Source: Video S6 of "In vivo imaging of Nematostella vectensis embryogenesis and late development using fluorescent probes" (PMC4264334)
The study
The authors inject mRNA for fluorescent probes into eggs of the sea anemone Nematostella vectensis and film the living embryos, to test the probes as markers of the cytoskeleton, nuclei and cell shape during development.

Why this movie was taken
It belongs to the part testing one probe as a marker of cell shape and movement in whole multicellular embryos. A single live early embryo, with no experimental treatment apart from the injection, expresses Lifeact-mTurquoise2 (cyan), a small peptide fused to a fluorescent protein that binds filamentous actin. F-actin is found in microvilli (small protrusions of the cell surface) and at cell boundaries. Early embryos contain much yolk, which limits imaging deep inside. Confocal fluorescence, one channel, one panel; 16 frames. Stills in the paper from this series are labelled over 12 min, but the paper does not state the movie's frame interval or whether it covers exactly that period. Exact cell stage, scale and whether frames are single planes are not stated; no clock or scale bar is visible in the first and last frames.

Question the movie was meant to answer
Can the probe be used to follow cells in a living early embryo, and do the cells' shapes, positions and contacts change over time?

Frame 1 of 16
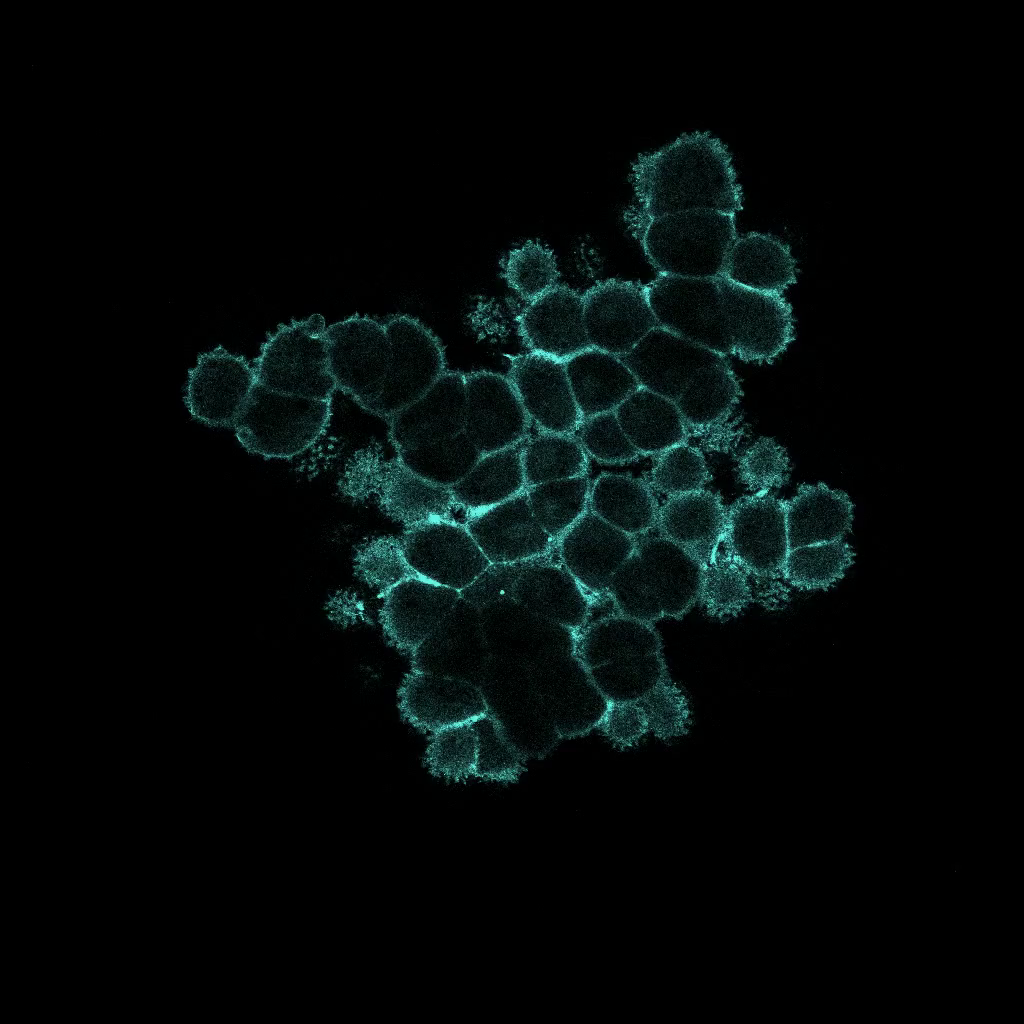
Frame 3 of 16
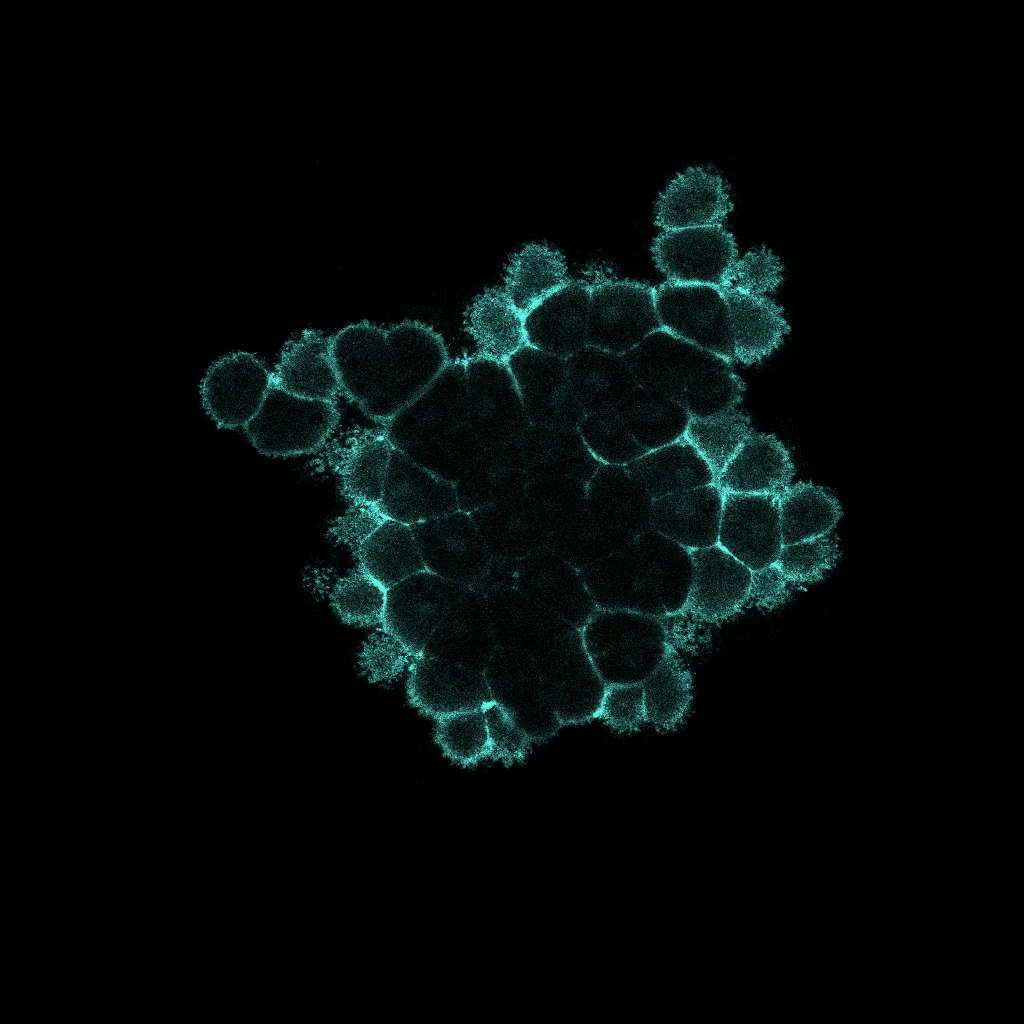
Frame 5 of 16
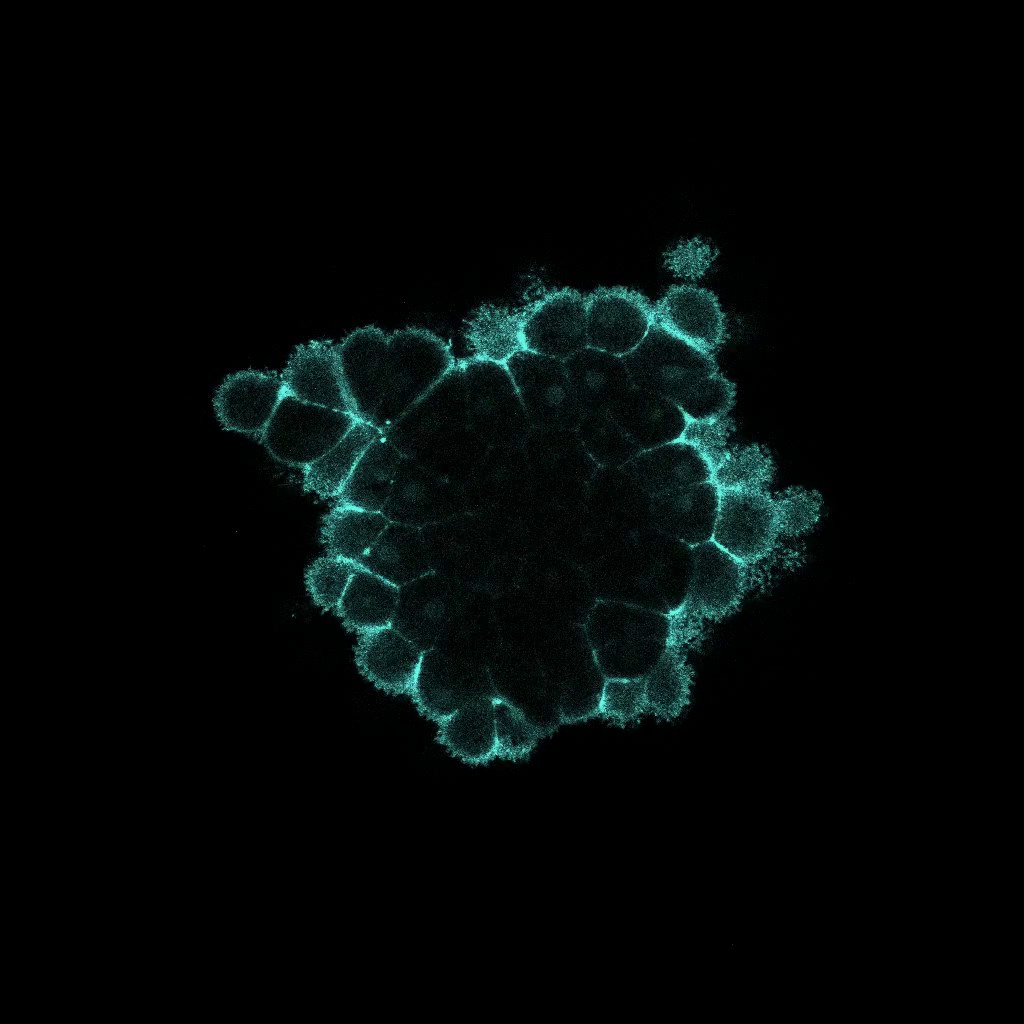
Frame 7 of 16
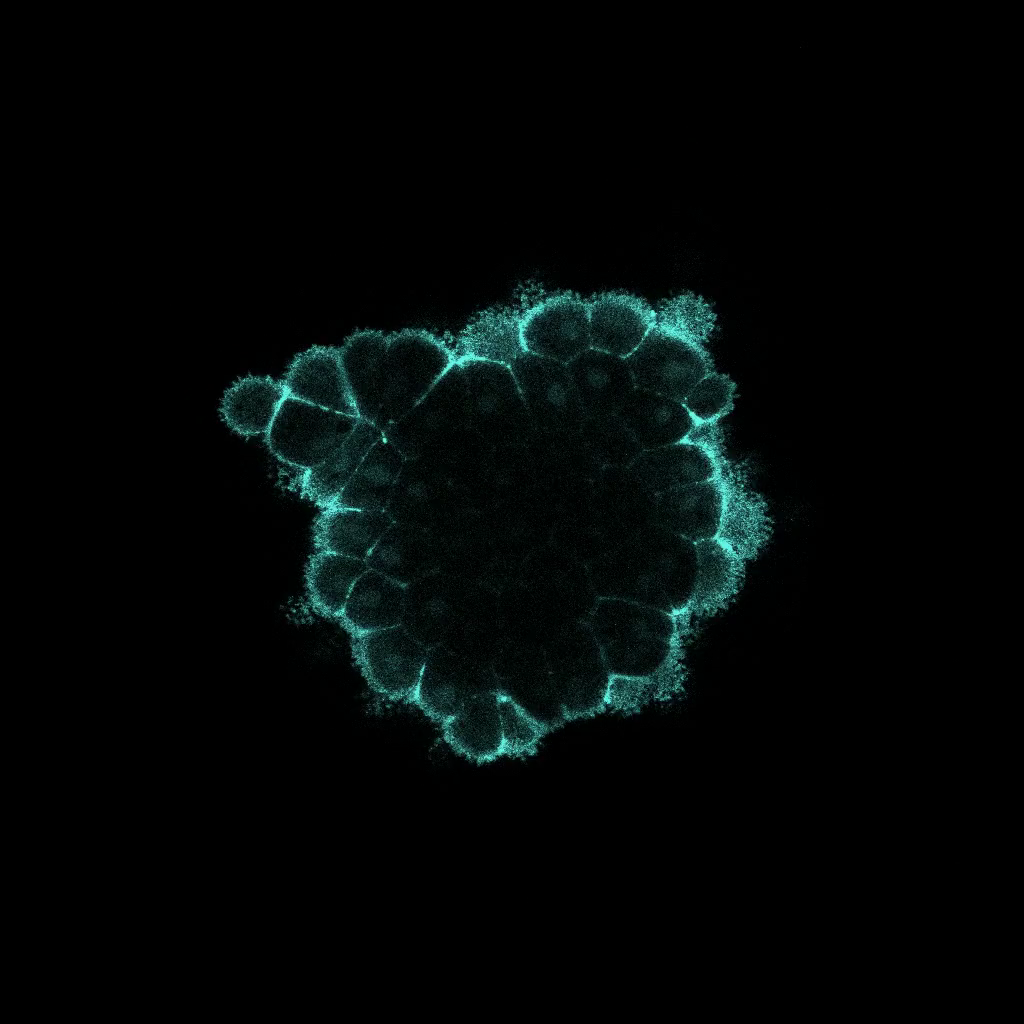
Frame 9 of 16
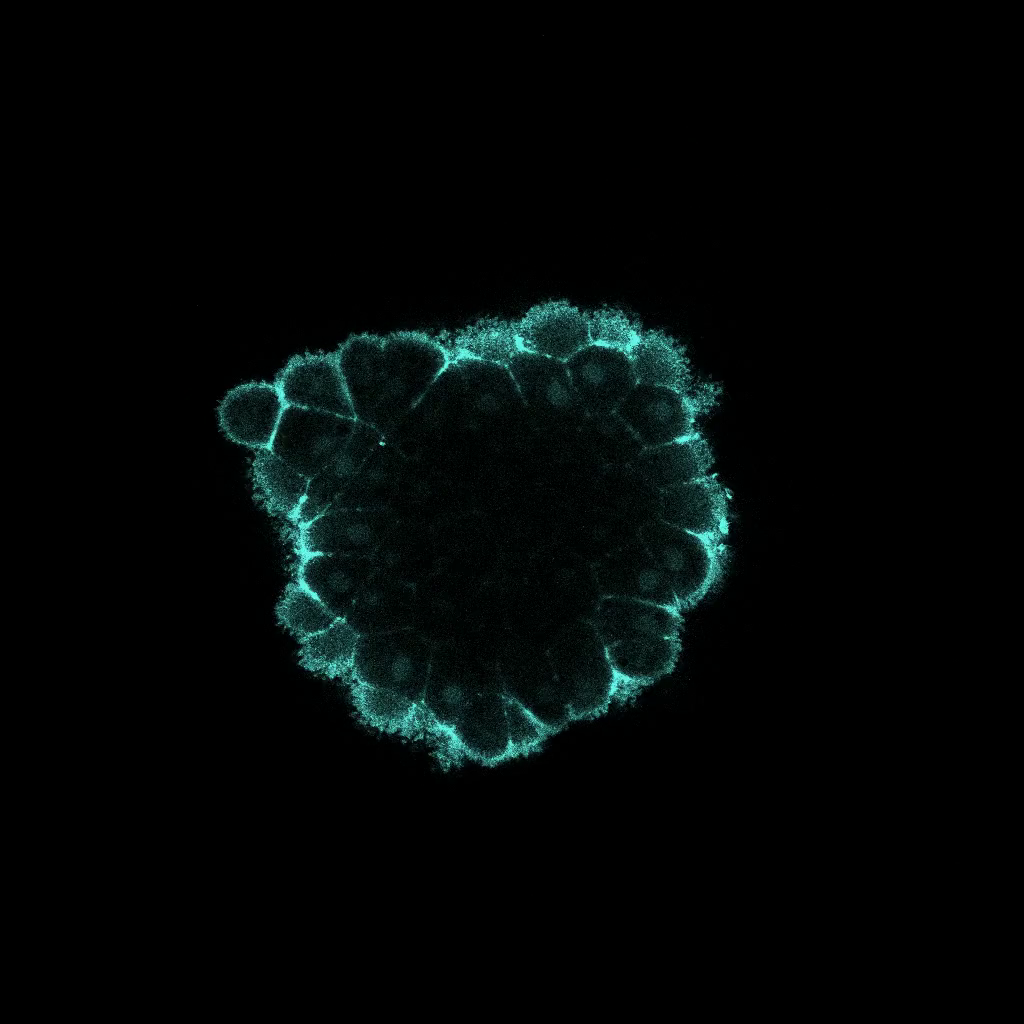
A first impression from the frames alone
Nuclei emerge while the embryo compacts, central cells first and left-arm cells later. Frames: nuclei are barely hinted at in frame 1, appear as pale disks in central cells by frames 2-3, are clear by frame 5, and appear in left-arm cells only from about frame 7 to 11. Over the same frames the gaps close and the arms fold in. The left-arm tip cell is also among the last to lose its round outline. Established: Nematostella embryos can alternate between loose and compact forms with the cell cycle, and cleavage can be asynchronous. Inference: each blastomere may tighten its contacts as it leaves mitosis, so compaction would spread cell by cell from the core outward and not as one embryo-wide contraction. The shifting section could also reveal nuclei in this order.

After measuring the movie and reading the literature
Nuclei show up later in embryo's left arm
While one loose sea anemone embryo pulls itself into a ball, nuclei became visible by frame 4 in 11 of 12 followed cells outside its left arm but later in at least 4 of 5 cells of that arm; a single optical slice cannot show whether those arm cells truly left division later or whether this drives the pulling-in.

The tests that would decide this, depth stacks with a DNA marker and a delay of mitotic exit, cannot be run on one plane of one embryo. What follows is an order of appearance, not a cause.

A Nematostella embryo just after cleavage is a loose cluster, and here it draws itself into a ball. Solidity rises from 0.81 to 0.98 and section area falls by a quarter. The paper shows this as Fig 5M.

The first reader added that nuclei emerge centre first and left arm later. I followed 17 cells, scoring a nucleus-sized disc against nearby cytoplasm. Outside the left arm, 11 of 12 cells had a visible nucleus by frame 4. In the left arm, by eye all five came at about frames 8-10. The numerical rule alone gives 4, 5, 7, 10 and 10: it agrees with the eye in only two of five, because membranes and diffuse signal disturb it. Four of five are later than 11 of 12 others either way, so the order holds, but the delay is uncertain, about 4 to 7 frames. One nucleus is already visible in frame 1, unlike the reader's account.

A nucleus becomes fully visible about 8 min after division, so a late nucleus may mark late exit from mitosis. The heart-shaped doublet keeps a steady outline while its nuclei brighten, and a lower-right pair still furrowed at frame 1 is also late. Against this, the tip cell and arm B gain nuclei at frame 10 just when their sections change most, as movement in depth would give, and I could not show nuclei growing. I put a contributing real lag at 60%.

That contacts tighten cell by cell as each leaves mitosis, spreading outward, is untested. Onset rises with distance from the centre (rho 0.83, n=17; 0.60 without the arm, n=12, hand-picked), but a peripheral top pair is early and a doublet at similar radius is late, so a late patch fits as well. Contact gain and nucleus coincide in one of three arm cells; arm B hardly changes and arm C begins flattening before its nucleus is clear by eye. Core contacts could not be segmented.

No other movie seen shows a compacting cleavage embryo. Cell-cycle-linked contact and asynchronous early cleavage are known in Nematostella. What is left as new is the order of nuclear appearance in these 17 cells of one embryo.

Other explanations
1) Section shift: folding arms and depth movement bring nuclei into the plane. For: f10 change in tip and arm B; core, top- and right-arm cells leave the plane. Against: steady sections of the heart doublet with gradual brightening. Sole explanation: about 0.3; very likely affects some cells.
2) Visibility: bright cytoplasm or scatter hides nuclei. For: arm B background falls from 74 (f3) to 49 (f10). Against: arm C and the heart doublet have dim cytoplasm (about 18-35) without clear nuclei early. Sole explanation: about 0.1.
3) Embryo-wide contraction or adhesion change not paced by each nucleus. For: smooth change of whole outline; arm B and arm C. Compatible with real nuclear lag. Main driver of compaction: about 0.5.
4) One late lineage or patch, not the end of a centre-to-edge wave. For: the top pair is peripheral (172 px) yet nucleated by f2, while the lower-right doublet at similar radius (191 px) is late. Against: rho 0.60 without the arm, n=12. If the lag is real: about 0.6.

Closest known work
Nearest opened: PMC4264334 (source): same movie; contact increase after cleavage and return of nuclei described separately. New: only the order of nuclear appearance among 17 followed cells of this embryo.
PMC9012326 (review, passages opened): early Nematostella divisions synchronous; Par3 and Par6 at surfaces and contacts between divisions, away during division, citing Ragkousi et al. 2017. Same: cell-cycle-coupled contacts. Differs: no spatial order within one compaction. Ragkousi 2017 itself was not found or opened, so it may hold closer results.
PMC4476184 (passages opened): early cleavage random, asymmetric, non-synchronous, weak junctions. Same: asynchrony. Differs: no nuclear timing against compaction.
PMC10978805 (opening only): cleavage cycles start synchronous and become asynchronous. PMC3867500 (opening only): coral embryology.

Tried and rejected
Automatic nucleus detection: 40-62 calls per frame, many on membranes and noise. First contrast score locked onto membranes in tip, arm C, heartL and c610; fixed nuclear offsets improved it but still disagree with the eye in arm C, heartL, heartR and the lower-right doublet. Nuclear half-maximum area: too noisy to show nuclear growth, so growth expected from re-formation was not demonstrated. Neck width of arms: uninformative. Watershed contact fraction: usable for arm cells to about f11, failed for core cells. Searches for ordered nuclear return in cnidarian compaction found nothing closer.

